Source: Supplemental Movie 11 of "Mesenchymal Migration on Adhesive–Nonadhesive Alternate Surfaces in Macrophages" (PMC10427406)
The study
The authors place primary mouse peritoneal macrophages on glass patterned with adhesive fibronectin (FN) regions separated by regions coated with PEG, a protein-repelling polymer. They film the cells and build a cellular Potts model of them.

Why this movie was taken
To compare model and experiment on FN stripes 10 µm wide, narrower than the 20 µm stripes used elsewhere. No drug treatment is mentioned. Left (Part I): simulation of one cell, clock in Monte Carlo steps (0 to 1060 MCSs). Pale pink bands are presumably FN and white is PEG; cell colour encodes actin activity, and red pixels mark podosomes (actin-rich adhesion structures). Right (Part II): time-lapse of many live cells in transmitted light (grey), with horizontal red stripes that are presumably dye-labelled FN. Clock 0 to 219 min, about 1 min per frame; scale bar 40 µm. The gap width is not stated for this movie.

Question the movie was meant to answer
How do simulated and real cells behave, in shape and position relative to the stripes, when the FN stripes are 10 µm wide?

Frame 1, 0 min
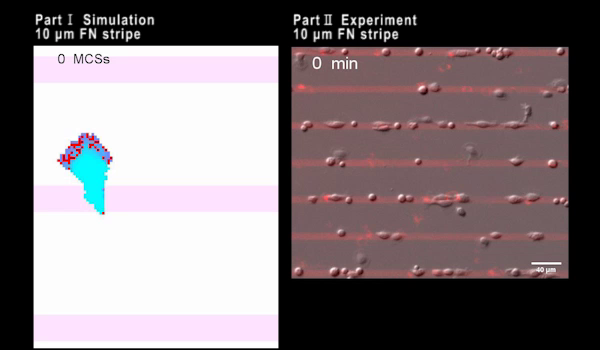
Macrophages crawl by coupling actin assembly at a leading edge to adhesion and rear retraction. Integrins grip fibronectin, and podosomes, small actin-rich adhesions typical of macrophages, anchor the cell and probe the surface beneath it. PEG resists protein adsorption and should deny integrins a foothold, although macrophages are known from other work to adhere through a broad set of receptors and to secrete proteins of their own. The experiment asks which surface the cells settle on, and what shape they take, when each adhesive track is only 10 µm wide, narrower than a well-spread macrophage; by the scale bar, the gaps are about 40 µm.

Most real macrophages now sit on the FN lines. Many are still round, so probably weakly spread, while others are spindle-shaped along the stripe, as expected if adhesion is confined to it. A few already reach into or lie within the PEG gaps, some flattened and fan-like, so PEG does not exclude them completely.

The simulated cell starts out polarised across the boundary: its broad, actin-active front, lined with podosomes, lies on PEG, while its narrow rear still spans the FN stripe. This suggests it is leaving FN, but one frame cannot establish direction.

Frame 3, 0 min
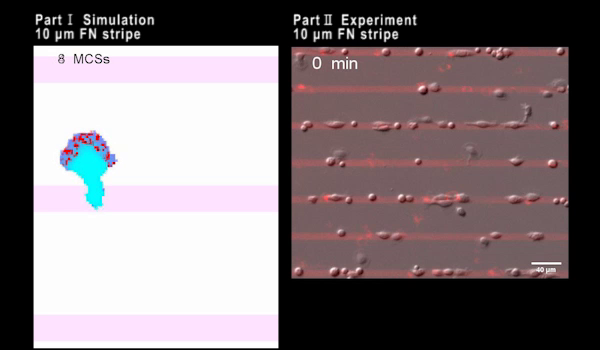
The simulated macrophage is pulling in its rear while its actin-active front fans out over PEG, which gives modest support to the earlier guess that it is leaving FN. The tail tip, which had just crossed the far edge of the stripe, draws back inside it and loses its lone podosome, while the tail narrows and blunts. The front changes from a peak to a rounded dome but gains little ground, so over these 8 steps the rear moves more than the front.

Podosomes stay confined to the active rim but occupy different sites each time, suggesting rapid turnover rather than fixed anchors. In a Potts model, protrusion reinforced by local actin activity, balanced against limits on cell size and boundary length, would probably produce this rounding and tail withdrawal. It need not mean the cell prefers PEG.

The experimental clock is still at 0 min and the real cells are unchanged, so they cannot yet test this behaviour.

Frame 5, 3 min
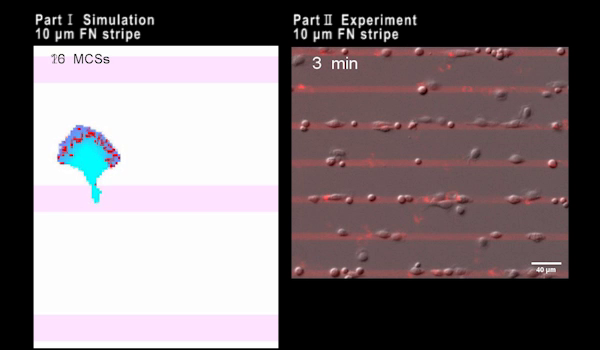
Some real macrophages are now remodelling within minutes and extending onto PEG, while the round cells barely change. The fan-shaped cell in one gap has drawn in its thin lamella and become compact, yet keeps a tail trailing to the nearby FN stripe. Its spread front was probably held only weakly, so contraction could outpace protrusion, though a normal protrusion-retraction cycle would look the same. The cell reaching farthest from the third stripe has shortened and broadened, with a thin lamella around its body. Beside it, a spindle cell has thickened and bulged off the stripe edge, leaving a thin extension along the FN. A narrow stripe thus aligns cells without fully confining them.

The simulated cell now advances its podosome-lined front farther over PEG as its tail thins and draws back by a similar distance, strengthening the case that it is leaving FN. Its fan-and-tail shape resembles that of the real gap cell at 0 min, but the simulated fan is widening rather than collapsing.

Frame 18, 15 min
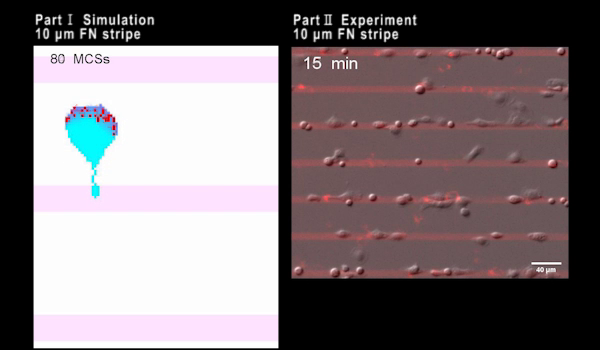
The simulated macrophage keeps crossing PEG, but its rear has stopped following. After a slight early withdrawal the tail tip stays at one spot on FN while the body advances, drawing the connection into a thread. Stronger adhesion to FN than to PEG would explain this pinning, so the steady tail retraction noted earlier has stalled. The fan also narrows into a teardrop as its actin-active, podosome-bearing rim shrinks to a cap. Inactive flanks are probably pulled in by boundary tension, leaving a more persistent, directed front.

Among the real cells, the one reaching off the third stripe has flattened into a broad, thin, irregular sheet over PEG, and a cell just below the second stripe has thinned toward it. This is active spreading, so PEG permits substantial protrusion. Another gap cell, near the fourth stripe, has elongated obliquely, without stripe alignment. Most round cells remain in place on FN, suggesting that the differences between cells reflect their motile state as well as the substrate.

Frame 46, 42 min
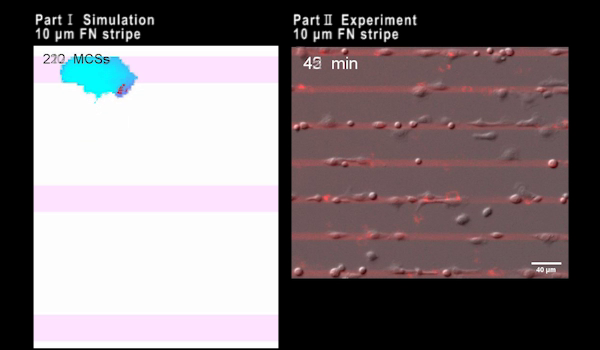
The simulated macrophage completes a hop from one FN stripe to the next. Its tail stays pinned until the front reaches new FN, then lets go within about 20 steps and is swallowed within tens more. The front next spreads sideways into two lobes, and the body settles lengthwise on the stripe, as stronger adhesion there would predict. Podosome pixels dwindle and stay at the PEG side of the boundary, even when actin-active cytoplasm covers FN. This amends the earlier note: podosomes seem to need PEG as well as an active rim, probably a model rule.

A real macrophage makes the same kind of hop. The broad sheet off the third stripe carries its body up to the lower edge of the second, trailing a thin tail that lets go near the third stripe by about 27 min and is gone by 30 min; slender neighbours stay along the third. The oblique gap cell shortens, crosses PEG and re-elongates parallel to the third stripe without settling on it. Meanwhile a cell below the fifth stripe peels off, joining another compact cell in the gap. PEG is therefore traversable, whereas FN mainly seems to guide elongation; podosomes are not visible in these live cells.

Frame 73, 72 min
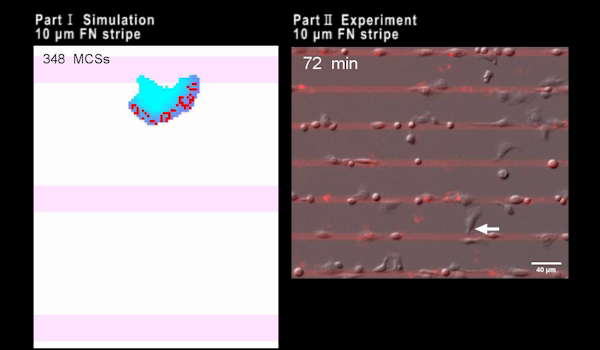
The simulated macrophage's stay on FN proves brief. It first stretches along the stripe, loses nearly every podosome and becomes almost uniform in low actin activity. Then a small podosome-bearing bud breaks onto PEG at one flank and grows into a broad active fan, pulling most of the body off FN within about 80 steps. Chance protrusion amplified by local actin feedback probably starts the exit. Podosomes return only with PEG contact, which strengthens the earlier inference that they need it.

Real macrophages show similar traffic. The authors' arrow follows a cell in the gap above the sixth stripe, probably one of the earlier compact cells. It nears that stripe, then elongates across the gap with a broad end on PEG and a narrow end at FN, like the model's fan and tail. Another cell leaves the fifth stripe and rounds up just below the fourth, so crossing does not require staying widely spread.

The gap cell below the third stripe instead shrinks into bright lobes by 51 min and shifts about 85 µm, past the third and second stripes, by 69 min. This is probably blebbing after loss of adhesion, perhaps death, so its travel may be passive drift rather than crawling.

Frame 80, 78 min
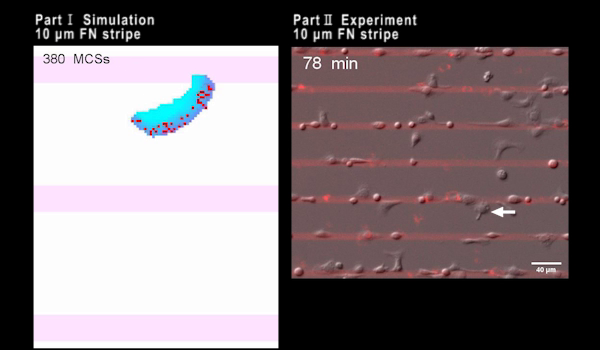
The arrowed macrophage is releasing its rear and pulling itself across the gap. Its narrow end lets go of the sixth stripe and draws in by roughly 20 µm in 6 min, mostly after 75 min, leaving a compact, ruffled body just below the fifth stripe with a short tail still pointing back. Broad end leading and narrow end trailing supports the earlier fan-and-tail comparison. Rapid shortening suggests actomyosin tension outlasting the rear adhesions, though myosin is not labelled.

The simulated macrophage also sheds an FN hold. Of its two rear contacts, the inactive one withdraws first, while the arm beside the active rim stays on FN. The body thins into an oblique crescent, with podosomes flickering along its convex PEG side and absent from the arm's FN portion. The rim widens as the rear is drawn in, probably because area is conserved.

Elsewhere, the round cell below the third stripe becomes teardrop-shaped on PEG, so rounding up can be reversible.

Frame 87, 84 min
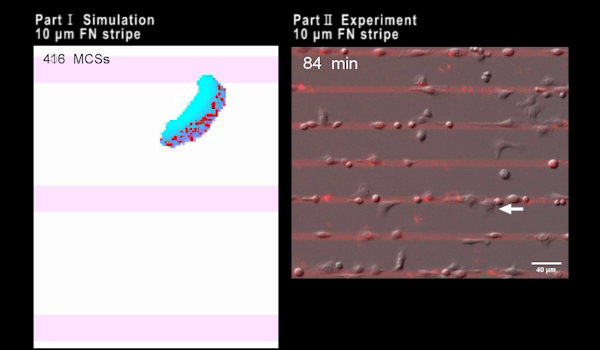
The arrowed macrophage appears to be completing its crossing: its short tail is gone and its ruffled body lies flatter against the lower edge of the fifth stripe, still mostly on PEG. New integrin contacts with FN may be stabilising the front while tension clears the rear, but contact with a neighbour there could also slow it.

The simulated macrophage instead pivots around its FN hold. Its free inactive end on PEG is drawn in while the convex active rim advances, turning the oblique crescent more upright. The arm on FN shifts only slightly. Adhesion there probably resists release, so the rim's push swings the body rather than freeing it. Podosomes remain plentiful along the PEG rim and absent from the FN arm, as before.

The teardrop-shaped macrophage below the third stripe rounds up again, closer to FN, while a round one on the fourth elongates along its stripe. Spreading and rounding thus alternate within minutes on both surfaces.

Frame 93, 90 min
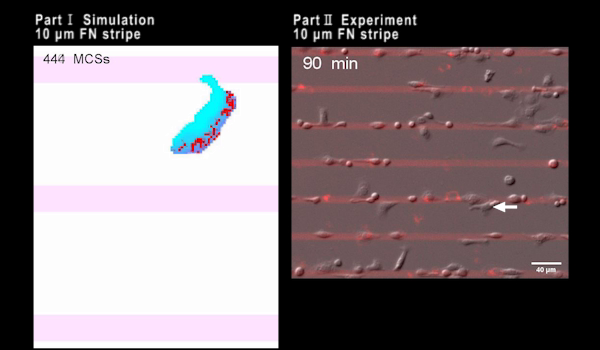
The arrowed macrophage now follows the fifth stripe instead of crossing it. Its compact body stretches into a slender, ruffled shape along the stripe's lower edge and shifts roughly 8 µm sideways. Touching FN has probably favoured adhesions along the boundary, although neighbours there may also block its way. Other cells align too: a fan at the second stripe collapses into a spindle, and a cell on the fourth travels about 28 µm along its line. The thin sheet below the third stripe contracts into a teardrop still on PEG, while the round cell below the fourth moves farther into its gap, so FN does not capture every cell.

The simulated macrophage amends the previous pivoting view: its body now pulls away. The tail tip stays fixed on FN while the arm drains into a narrow hooked tail, resembling the earlier pinned tail. Podosomes thin out mid-rim, leaving clusters at the shoulder and lower end, so actin-driven pushing may be becoming uneven.

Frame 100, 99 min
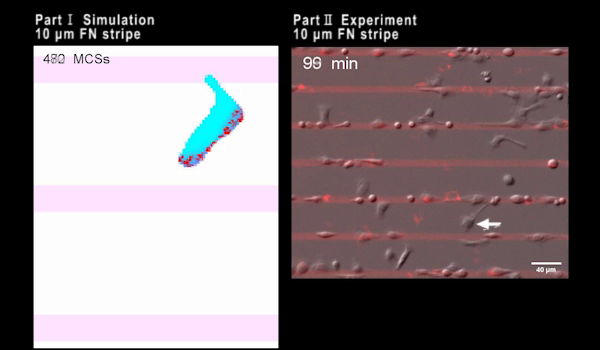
The arrowed macrophage reverses, so its run along the fifth stripe was a brief pause, not a lasting capture by FN. It first widens away from the stripe edge. By 96 min its ruffled body is a fan on PEG, roughly midway back to the sixth stripe, with a thin tail reaching the fifth. Front and rear have therefore swapped within about 10 min, probably because actin assembly restarted on the PEG side while older FN adhesions held the tail. Contact with neighbours may also have helped repel it.

The simulated macrophage keeps its tail tip pinned on FN, but the hook straightens as its lower end creeps toward the next stripe. Its active rim thins in the middle, leaving podosomes concentrated at the shoulder and lower tip. These probably act as competing fronts, stretching and narrowing the body.

Below the third stripe, the teardrop cell draws out a long, bent tail on PEG, so such tails do not require an FN anchor. Many round cells stay put.

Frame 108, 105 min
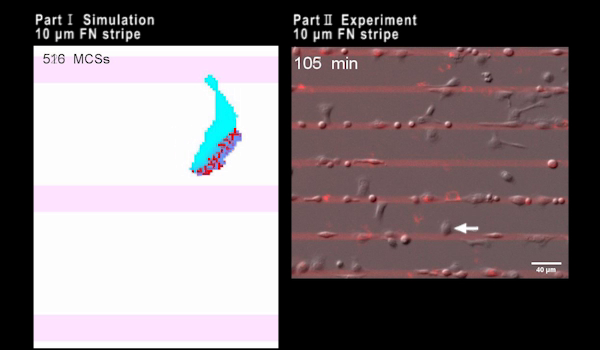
The simulated macrophage resolves its competition between two fronts. Activity at the shoulder shrinks to a thin line and its podosomes vanish by about 496 MCSs; the former shoulder then draws in slightly. The lower rim meanwhile thickens into one broad, podosome-rich front closing on the next FN stripe. This supports the earlier competing-fronts idea: local actin feedback probably amplified one site while limits on area and boundary disfavoured the other. The tail tip stays pinned on FN.

The arrowed macrophage commits to its reversal. Its tail to the fifth stripe is gone by 102 min, and by 105 min its body is a compact oval just above the sixth, having moved about 30 µm, mostly parallel to the stripes. Rear release probably freed it to contract and shift, though new FN contact is not clear.

Below the sixth stripe, a spindle cell disappears from PEG between 102 and 105 min as two rounded cells appear at the stripe. It probably moved there with its neighbour, suggesting that reaching FN need not trigger spreading immediately.

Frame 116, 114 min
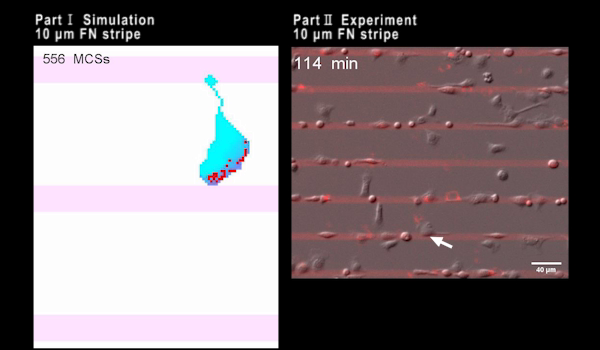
The arrowed macrophage reaches the sixth stripe and re-polarises there without being captured. Its compact oval loosens into a ruffled fan by 108 min and slides about 25 µm along the stripe's upper edge. By 114 min the broad body is still mostly on PEG, with a thin process trailing along FN. The stripe probably holds the rear while actin-driven spreading continues on PEG, so FN biases its path without confining it.

The simulated macrophage shows a similar division of labour. Its tail tip stays pinned on FN while the tail drains to a thread after about 540 MCSs, and its front just touches the next stripe. Podosomes first concentrate at the far shoulder, then dwindle to a thin line with a cluster at the leading tip, so the front is still being redistributed.

Below the third stripe, the teardrop cell raises a second arm toward that stripe by 108 min, pulls in most of its long tail by 111 min, then withdraws the arm by 114 min. Retraction within 3 min each time is consistent with contractile release. One of the two rounded cells at the sixth stripe elongates back onto PEG, so its stop at FN was brief.

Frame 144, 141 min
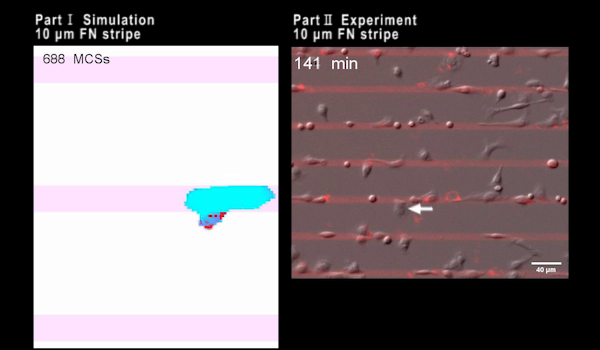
The simulated macrophage completes a second hop, repeating the first one's sequence. Its tail thread lets go of FN at about 580 MCSs and is absorbed by 596, soon after the front enters the next stripe. The body spreads into two lobes and settles lengthwise on FN, almost losing its podosomes and actin activity. By 664 a bud emerges on the far PEG side, and podosomes multiply there by 688. This strengthens the view that FN contact is a pause, with podosomes needing PEG.

The arrowed macrophage crosses the gap yet again. It spreads thinly on PEG while tethered to the sixth stripe, rounds up by 132 min, and elongates against the fifth by 138 min. By 141 min it is a faint fan mostly on PEG, so renewed protrusion probably outcompeted FN adhesion.

Two macrophages converge on the stationary, lobed cell above the second stripe. One stretches off that stripe to touch it by 120 min and another joins from the first stripe. By 132 min they separate, the lobes apparently shared between them. This resembles clearance of a dying cell; in fly embryos, macrophages reach toward and envelop corpses with lamellipods [PMC7262594]. Without a death marker it is a guess, but such cues could also draw cells onto PEG.

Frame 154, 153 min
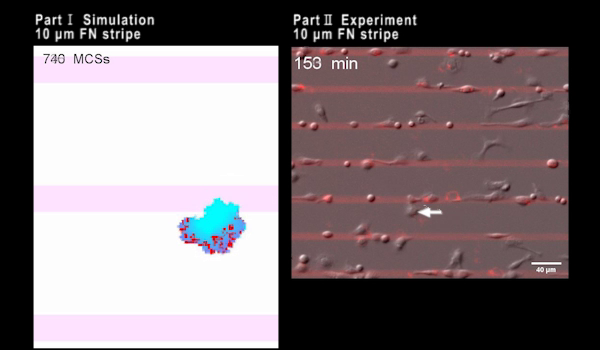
The simulated macrophage is leaving its second FN stop by turning the small bud into a new front. Between 688 and 740 MCSs the active, podosome-rich region widens over PEG while the inactive body is pulled in. The arm along the stripe tapers, then withdraws fastest between 712 and 724, leaving a short, broad rear on FN. Podosomes multiply but stay on PEG, as in the first exit. Conserved area probably links front growth to rear withdrawal, with actin feedback outcompeting FN adhesion.

The arrowed macrophage hovers rather than crossing. It drifts about 15 µm sideways beside the fifth stripe, sits slightly deeper in PEG at 150 min, and by 153 min has a short process reaching FN. Adhesion there probably tethers it.

Other macrophages round up on both surfaces: the one hanging below the fourth stripe draws onto FN by 147 min, whereas a teardrop-shaped cell above the seventh rounds on PEG. Contraction therefore does not depend on which surface a cell occupies.

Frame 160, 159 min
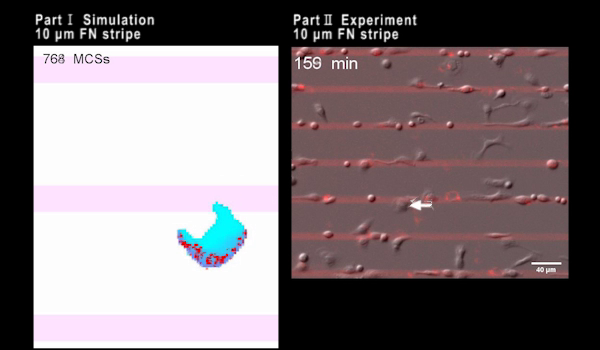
The simulated macrophage has stopped freeing its rear and now stretches between FN and its advancing front, modifying the earlier picture of steady rear withdrawal. From 740 to 768 MCSs the FN-bound rear narrows from a broad block to a short arm, but its tip barely shifts, while the front gains roughly 5 µm of PEG. The free flank on PEG also becomes an arm, leaving a concave back. Adhesion probably holds one arm, while the active rim extends faster than the inactive centre can follow. Podosomes gather toward the middle of the rim by 768 MCSs, suggesting activity is focusing into one front, as before earlier crossings.

The arrowed macrophage barely moves until 156 min, then shifts about 13 µm along the fifth stripe and settles flatter and closer to its edge. Its short process reaching FN probably guided this return, although body and process are hard to separate. In the gap below the second stripe, a long spindle draws in its far end and bends on PEG, so shape changes there without FN alignment.

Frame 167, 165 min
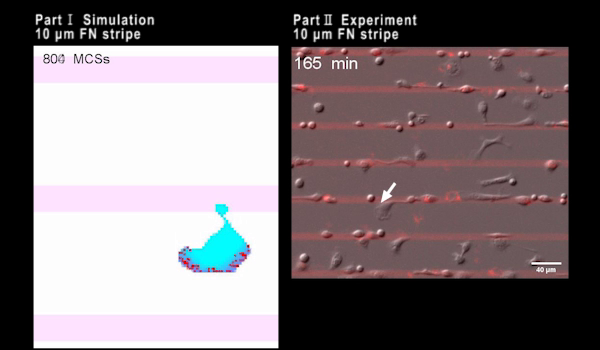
The simulated macrophage's FN hold is becoming a tethered tail, while its front broadens rather than focusing into one tip, so the earlier expectation of a single front was premature. The rear tip stays on FN as the arm drains into a thread just on the PEG side, leaving a small knob, probably because adhesion resists release while area flows into the body. The free flank arm is pulled toward the front, filling the concave back. Podosomes leave the middle of the rim and regroup toward both ends, with a thin line between; the front gains only about 1-2 µm.

The arrowed macrophage does something comparable: it elongates beside the fifth stripe by 162 min, then by 165 min fans onto PEG with its narrower end near FN, having moved about 25 µm along the stripe. FN probably anchors its rear again.

Below the second stripe, a teardrop cell rounds up and the long spindle shortens into a teardrop, consistent with contraction on PEG.

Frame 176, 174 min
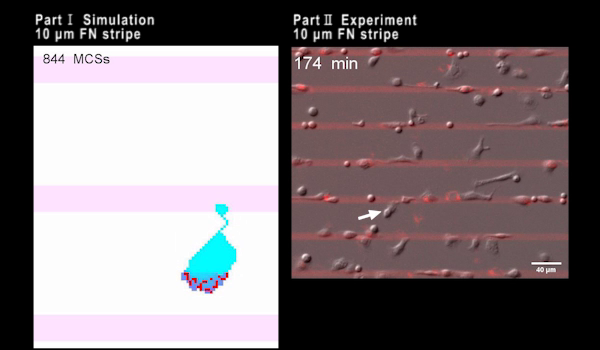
The simulated macrophage now settles into one front, so the competition between the ends of its rim proves transient and the single front expected earlier does emerge. Podosomes thin out along one end until few remain by 820 MCSs. They concentrate first at the other end, then in a cap facing the next FN stripe. Local actin feedback has probably amplified one site, leaving boundary tension to pull in the inactive shoulders. The fan narrows to a teardrop and advances roughly 8 µm, while the pinned FN knob stays put and the tail thread lengthens.

The arrowed macrophage stretches obliquely from the fifth stripe into PEG by 171 min, then contracts by 174 min into a compact body just below that stripe. Its PEG end withdraws toward FN, so adhesion there probably outlasted the extended front's grip.

Below the third stripe, a long-armed cell likewise retracts into a compact, branched shape, whereas the spindle below the fourth lengthens obliquely. PEG thus supports both extension and contraction.

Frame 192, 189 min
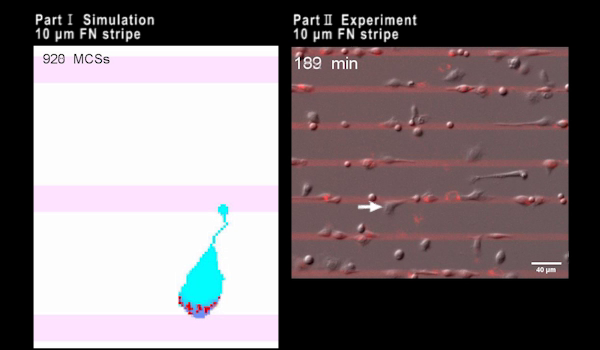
The simulated macrophage reaches the next FN stripe, but by a stuttering advance that qualifies the single-front view. Podosomes fill the cap until about 868 MCSs, then dwindle into patches at its edges and tip, and progress slows. By about 920 MCSs they regroup in a narrower cap and the front jumps roughly 4 µm in about 12 steps, touching FN with a podosome-free tip. Local actin feedback probably faltered, then refocused. The tail knob stays pinned on FN; a lone podosome flickers at its PEG edge without producing a front, so PEG contact alone does not sustain protrusion.

The arrowed macrophage drifts about 20 µm along the fifth stripe by 180 min, then returns, fanning onto PEG by 189 min with its narrow end at FN, as if tethered there again.

Below the third stripe, the branched cell becomes a teardrop, then a thin fan. A neighbour leaves the fourth stripe and nears the third as a compact cell, while a spindle below the sixth rounds up. PEG crossing therefore still does not demand broad spreading.

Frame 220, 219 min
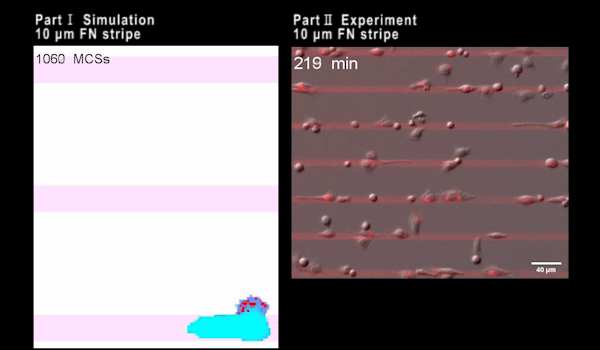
The simulated macrophage completes a third hop, then turns back toward the gap it just crossed. Its tail knob lets go of FN by 944 MCSs, as the front enters the next stripe, and the thread is absorbed by about 968. The body spreads lengthwise on FN and almost loses its podosomes. Faint actin activity survives at one end, and there a podosome-bearing bud breaks onto PEG by about 1032. Exit may therefore be seeded by residual activity, amplified at PEG contact, rather than by chance alone. The return is not evidence of a reversal: the simulated field shows only about 3 µm of PEG beyond this outer stripe, as at the first stop, so no other gap is offered.

The arrowed macrophage, if correctly followed once its arrow disappears, rounds up on PEG by 195 min, leaves the fifth stripe and reaches the sixth beside a round cell by 213 min. It then stretches back up onto PEG by 216-219 min, its lower end still near FN. The long spindle below the fourth stripe collapses toward its thin end within 6 min, then reaches FN still compact. One macrophage conversely leaves the sixth stripe and rounds on PEG. Narrow FN thus serves as a stopover and anchor, without lasting confinement.

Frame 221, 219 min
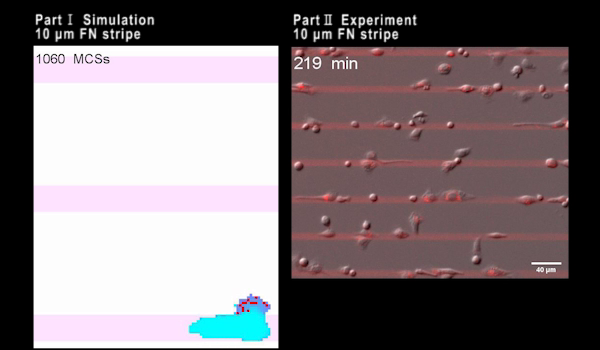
Neither system visibly changes over this interval: both clocks hold at 1060 MCSs and 219 min, and the slight differences in outline are no larger than flicker between neighbouring frames. The movie therefore ends partway through the simulated macrophage's exit. Its podosome-bearing, actin-active bud sits on PEG, while the inactive body still lies along FN. The two earlier exits began this way, so the bud would probably grow into a new front, but that is not shown, and the turn back toward the gap remains a beginning rather than a completed reversal.

The real macrophages end in mixed states: round or spindle-shaped cells on FN, compact or elongated cells on PEG, and some spanning both. This supports the view that narrow FN guides and anchors cells without confining them. Podosomes cannot be seen in the live cells, so the model's link between podosomes and PEG remains untested here.

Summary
Macrophages move by coupling actin-driven protrusion to adhesion and rear release. Here, narrow FN lines act as stopovers and anchors, and PEG can be crossed.

The simulated cell makes three hops between stripes, its front first touching new FN at about 150, 560 and 915 steps (shown beside 30, 114 and 189 min; the two clocks are paired only by playback). It crosses PEG as a fan or teardrop with a podosome-lined front and a tail held on FN, and it never loses all FN contact. The tail releases soon after the front reaches new FN. The cell then lies along the stripe, quiets and buds back onto PEG, as it is doing when the movie ends.

Real macrophages begin mostly round or spindle-shaped on FN (0 min), and some extend onto PEG within minutes. One crosses from the third to the second stripe by about 30 min. The arrowed cell shuttles between the fifth and sixth stripes: across by 84 min, back by 114, across again by 138, then probably at the sixth by 213 before stretching back onto PEG. One gap cell becomes lobed and is later handled by two neighbours, probably as a dying cell. Many round cells hardly move. Actin feedback and contractility probably drive the shape changes, but neither is labelled in the live cells.

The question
The movie answers this partly. On 10 µm FN, simulated and real cells both elongate along stripes, straddle the boundary and cross PEG as fans with narrow rears, without lasting confinement. The 72 min frame shows the resemblance best; 105 and 159 min show both systems in the gaps, and 219 min shows the mixed outcome.

They also differ. The simulated cell has most of its area on PEG in about 70% of frames and never rounds up; many real cells stay on FN, and crossing cells often become compact. Compact cells may have lost their FN hold: in the paper's Movie 3, cells on plain PEG stay round, and in its Movie 10 a simulated cell that loses FN also rounds up until it regains it. In that movie a simulated cell on stripes about twice as wide stays mostly on FN for over 500 steps, against roughly 100-125 per completed stay here. That fits easier exit from narrow stripes, but it is one run of each, and live cells are uncounted. Labelled patches in the gaps may also be stray FN.

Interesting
1. Simulated podosomes appear where the active front meets PEG and never inside an FN stripe, here or in the three stripe simulations of the paper's Movie 10, including one labelled podosome up-regulated. I am fairly confident this is built into the model; whether live cells do it is open. Imaging F-actin and vinculin in live macrophages on the stripes would test it.

2. The simulated tail releases within about 15-30 steps of the front gaining new FN, in all three hops. Front and rear adhesions may compete through tension or limited cell area. I am confident of the timing, less so of the cause; the arrowed cell's rear sometimes lets go without clear new FN contact. Varying gap width, inhibiting myosin on 10 µm stripes and imaging integrins would help.

3. Some round cells stay on FN almost throughout, others switch between rounding and spreading, and a lobed cell (51 min on) attracts or meets two macrophages around 120-132 min. Round cells could be quiescent macrophages, dying cells or other peritoneal cells such as B cells; the encounter could be corpse clearance or chance contact. Immobility and contact are clear, identity and cause unknown. Annexin V during filming, with F4/80 and CD19 staining afterwards, would distinguish these.

